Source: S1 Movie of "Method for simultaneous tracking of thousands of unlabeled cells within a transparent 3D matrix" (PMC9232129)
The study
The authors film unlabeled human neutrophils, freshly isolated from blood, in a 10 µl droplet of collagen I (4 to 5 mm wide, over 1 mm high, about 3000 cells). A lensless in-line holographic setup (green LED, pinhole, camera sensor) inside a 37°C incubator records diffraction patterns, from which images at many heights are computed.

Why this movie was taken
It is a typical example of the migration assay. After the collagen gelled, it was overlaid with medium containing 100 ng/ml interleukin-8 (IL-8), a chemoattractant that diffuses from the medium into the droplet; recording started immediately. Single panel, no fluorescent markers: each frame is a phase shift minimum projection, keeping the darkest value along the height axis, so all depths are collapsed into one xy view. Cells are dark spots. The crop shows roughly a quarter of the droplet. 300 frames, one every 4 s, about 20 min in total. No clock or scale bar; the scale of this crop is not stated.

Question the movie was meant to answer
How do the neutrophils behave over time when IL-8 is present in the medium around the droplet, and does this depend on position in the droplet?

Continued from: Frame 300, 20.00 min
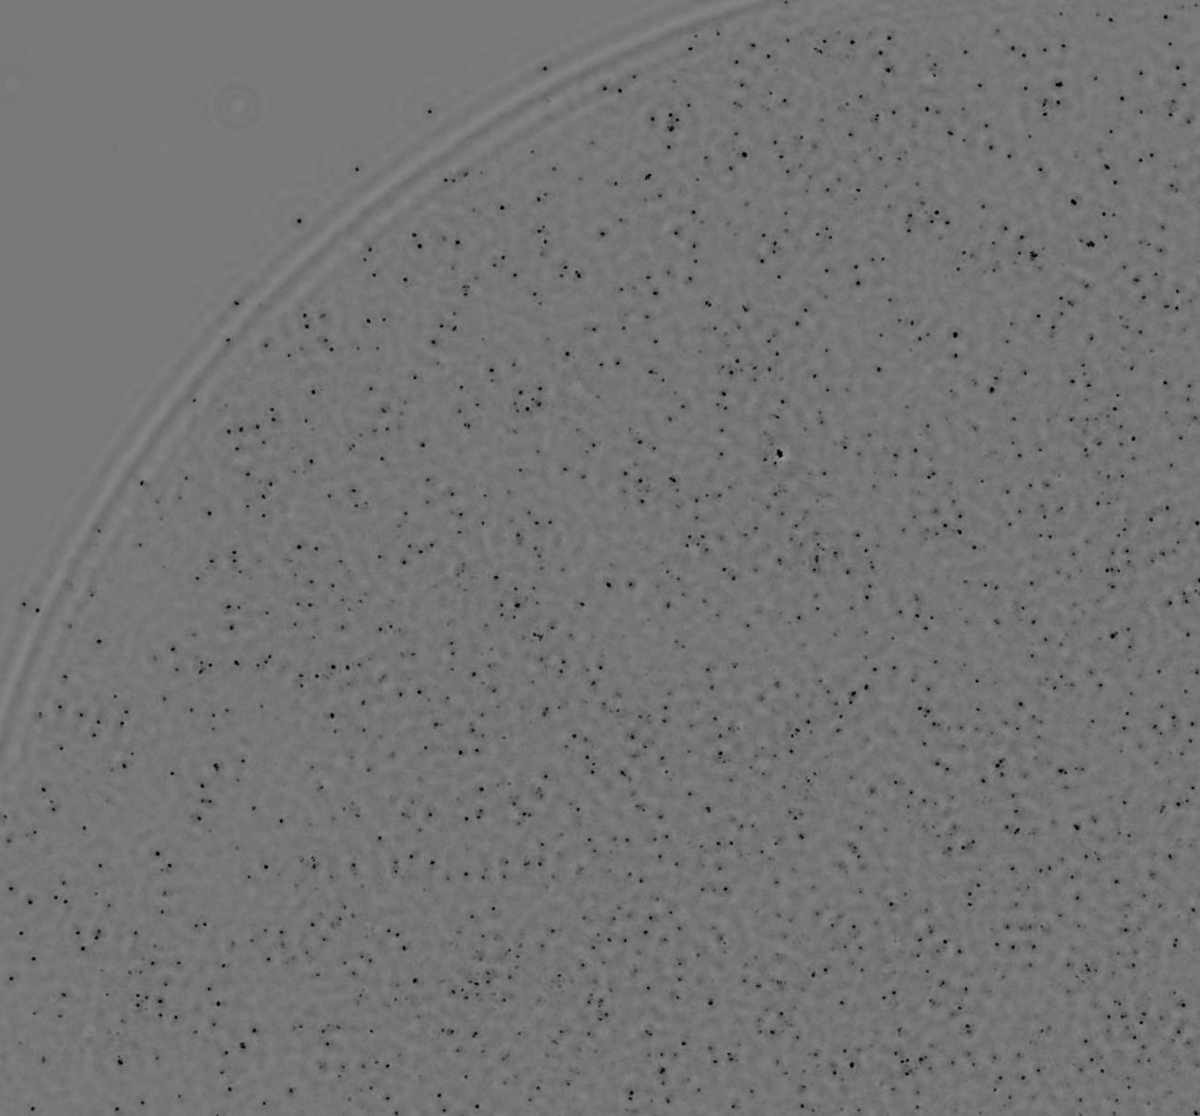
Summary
Human neutrophils in the collagen dome switch from near-stillness to crawling as IL-8 enters from the medium, and the switch spreads inward. At 0 min they lie dispersed and almost motionless. Half are crawling by about 1 min near the rim, 1.8 min some 0.8 mm inside, 2.7 min about 1 mm inside and 4.7 min at the droplet's centre (scaled to a 2 to 2.5 mm radius). Each cell darkens around its start, probably as it changes shape. Once moving, cells crawl at a net 15 to 20 µm per minute and about 80% of movers in a broad belt 0.3 to 1.3 mm inside the rim head outward, a heading that turns with the arc. The bias falls to about 60 to 70% by 20 min while speed holds. A first cell crosses the rim at about 10.7 min, several lie outside by 16.19 min and about seven by 20.00 min. The rim stays fixed. The outer 0.3 mm of gel, with the rim, becomes about a quarter to a third fuller, without a sharp band or a demonstrable depleted zone. No swarm forms.

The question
Largely answered. With IL-8 outside, neutrophils become motile and migrate outward, and both depend on position. Start time follows distance from the gel surface; 0.00, 2.54 and 5.48 min show this best. Outward bias is strongest in the belt behind the rim, weak in the centre, where the gradient probably points upward and is hidden, and weak beside the rim, where it vanishes near the end. In other work fewer than 10% of unstimulated neutrophils migrate in collagen and 100 ng/ml IL-8 raises both number and speed (PMC4320071). That fits IL-8 as the trigger, but this movie has no IL-8-free control, so another medium component is not excluded. Three-dimensional tracks sorted by distance to the nearest surface, with and without IL-8, would settle it.

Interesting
1. Central cells start within 5 min although nearly 2 mm from the rim, too far for IL-8 to diffuse sideways. It probably enters through the dome's upper surface, with cells responding to its dilute front. The order of onset is clear; the route is inferred. Onset time against depth, or a fluorescent tracer of similar size, would test it.

2. Guidance fades while motility persists, and it is lost at the edge before the interior. IL-8 may flatten as it fills the gel, or receptors may desensitise; IL-8 also gives weakly directional migration in mazes (PMC5789854). The fall is clear, the cause a guess. Renewing the IL-8 step, or uniform IL-8 from the start, would separate these.

3. Cells beyond the rim crawl at roughly half the speed of those inside, and one scarcely moves from 16.19 to 20.00 min while others outside advance. Parked cells may have lost the gradient or their traction, or stuck to the chamber floor. Confidence is moderate with so few cells. Labelled collagen and altered floor coating would test it. Separately, a loose patch in the lower interior stays about twice as dense as its surroundings from about 14 min, without converging cells or further growth; chance overlap in depth is the simplest reading.

